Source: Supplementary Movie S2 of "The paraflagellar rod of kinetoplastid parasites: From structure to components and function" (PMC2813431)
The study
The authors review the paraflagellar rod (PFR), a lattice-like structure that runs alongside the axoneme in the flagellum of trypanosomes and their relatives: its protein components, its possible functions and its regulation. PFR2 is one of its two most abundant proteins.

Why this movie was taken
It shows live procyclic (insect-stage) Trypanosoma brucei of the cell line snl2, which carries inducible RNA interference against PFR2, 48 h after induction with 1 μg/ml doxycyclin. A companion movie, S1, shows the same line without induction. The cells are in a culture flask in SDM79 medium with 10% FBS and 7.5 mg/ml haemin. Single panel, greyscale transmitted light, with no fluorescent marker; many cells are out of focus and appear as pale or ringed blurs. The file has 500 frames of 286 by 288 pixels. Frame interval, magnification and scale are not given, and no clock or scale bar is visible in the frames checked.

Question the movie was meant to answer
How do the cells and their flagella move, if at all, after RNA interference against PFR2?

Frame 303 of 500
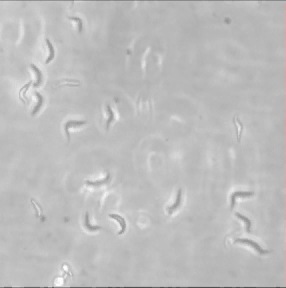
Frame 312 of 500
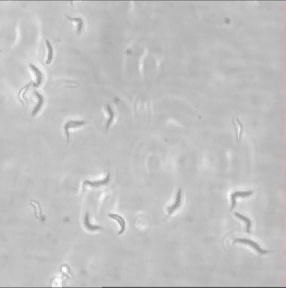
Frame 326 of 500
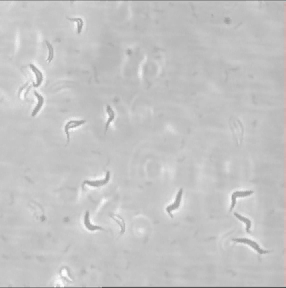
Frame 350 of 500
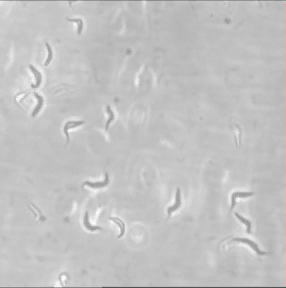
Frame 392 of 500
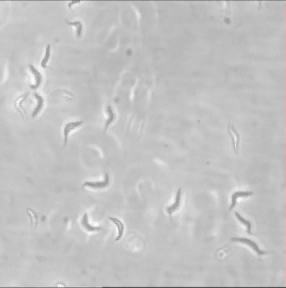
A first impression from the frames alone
Slow inward-travelling body bends and fast tip flicks in the same trypanosome. Seen: the cell's curvature reverses, it straightens by about frame 385-400, and it is bowed again near 428. My denser-sampled notes put two reversals at 262-312 and 389-429, each with a bend moving in from the thread-bearing end toward mid-body over about 25-30 frames. The same end flicked every four to five frames at about 281-307. Known: a normal procyclic beat is initiated at the tip and propagates toward the base. Inference: initiation at the tip and propagation along the attached flagellum may have separated, so that many tip strokes occur for each bend that reaches the body. The slow reversal might instead be a different process, such as a switch between two curved states of the axoneme. The background does not describe two time scales.

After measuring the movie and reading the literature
Slowly turning, fast-twitching trypanosome after flagellar rod knockdown
In one trypanosome that has lost most of its flagellar rod, the front tip briefly flicked about every four frames while the bend of the body reversed twice, slowly and partly out of the image plane, which fits slow rolling of a curved cell but does not prove it.

The decisive test could not be run: nothing in this movie marks the body's own orientation, so slow rolling and a slowly travelling bend cannot be separated, and the frame interval is unknown.

Trypanosomes swim by sending bends from the free flagellar tip toward its base, bending the attached body with it. The first reader saw one PFR2-depleted cell flick its tip quickly and reverse its body curve slowly. Both are seen. The bend changes sign twice (frames 262-288 and 375-407), each time entering at the thread-bearing end and reaching mid-body in about 25-30 frames. Behind mid-body the order is not inward. Neighbouring crescents keep their bends through the same focus changes. Between 278 and 316 the tip flicks mostly every 4-5 frames; the rhythm is significant in one of five windows before correction and in none after it. The flick shrinks from 14 degrees at the tip to 2-4 degrees in the posterior third.

Slow roll of a curved cell is the preferred reading for this one cell, at about 0.55. The hooked tip points left, is then seen as a bright end, and later points right. Bright patches at 250-275 and 395-418 show part of the cell leaving the image plane while two neighbours stay steady. Curvature phase advances mostly one way, though a travelling wave would do the same. Several measurements do not fit simple roll: both reversals are bright although steady turning predicts opposite depths, the phase stalls at 320-370, one brightening coincides with a focus shift, and a second reversing cell shows no bright patch during its reversal.

Slow reversal occurred in two of three induced cells tracked. The one uninduced cell tracked also shows inward bends and bright patches, mostly over 5-30 frames, with stronger fast bending. With one control cell, neither a difference nor a PFR2 cause is claimed.

The source review already states that tip beating after PFR2 ablation is not effectively propagated to the base. Normal trypanosomes roll once in about eight beats, and tumbling wild-type procyclic cells can beat distally while the rest is held in a curve, the nearest result opened. Figures 1 and 3 do not show this behaviour; Figure 2, a gel by its caption, was not opened. What remains new is small: a measured slow bend reversal, in frames, in one cell. Fast imaging with a flagellar or body-fixed marker would decide.

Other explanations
1. A slow 3D bend travelling from the tip along a body that does not roll (the reader's main idea): 0.25. For: inward sign changes to mid-body in 2 of 2 reversals of the target, and one in the right cell without a clear depth cue. Against: posterior of mid-body the order is not inward. It predicts much the same curvature and depth pattern as roll; not excluded.
2. Rocking, i.e. roll one way and back: 0.1. It explains why both reversals are bright; against it, the phase continues the same way rather than retracing.
3. A planar switch between two curved axoneme states: 0.05. Against: S-shaped intermediates and the out-of-plane tip.
4. Focus, drift or segmentation artefact: 0.05. Neighbours keep their bends and the reversal is plain in raw frames.
Separately, fast flicks as under-sampled full-length waves: partly supported. The signal reaches beyond mid-body with graded phase but only 2-4 deg in the posterior third, which could also be recoil. True frequency and direction cannot be tested without the frame rate.

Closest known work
Nearest: PMC6737910 (opened): in 75% of 28 tumbling wild-type procyclic cells the distal half beats (about 5 Hz in the examples) while the rest is held in a curve of about 90 deg; forward swimmers roll. Same distal beat on a held curve; differs in wild-type cells, reversed beat, 3D imaging.
PMC2813431 (opened): source review, citing Branche et al. 2006, tip amplitude kept but not propagated after PFR2 loss. Same as the fast part; no slow reversal in the passages read. Branche et al. was not opened.
PMC3499580 (opened, passages): bloodstream cells roll at 2.8 Hz with an 18.3 Hz beat damped along the body. Same two time scales; PFR-intact fast swimmers.
PMC5308837 (opened, passages): procyclic cells are helical and roll at 11 rad/s; no PFR2 case in the passages returned.
PMC8277818 and PMC3250385 (opened, passages): PFR structure; no slow reversal found there.
Left as new: only a measured slow bend reversal in one PFR2-depleted cell, in frames.

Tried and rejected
The first tracker used a wrong start point and covered only 411-444; replaced. The first S1 track caught 17 frames; restarted, it covered 320, though nearby cells may contaminate some frames. A 4-5 frame flick throughout the track was tested and not found. A rank-2 curvature fit does not separate roll from a travelling wave, so it is not used as proof. A planar switch is disfavoured by S-shapes and the out-of-plane tip. No original AVI was available for a frame rate.

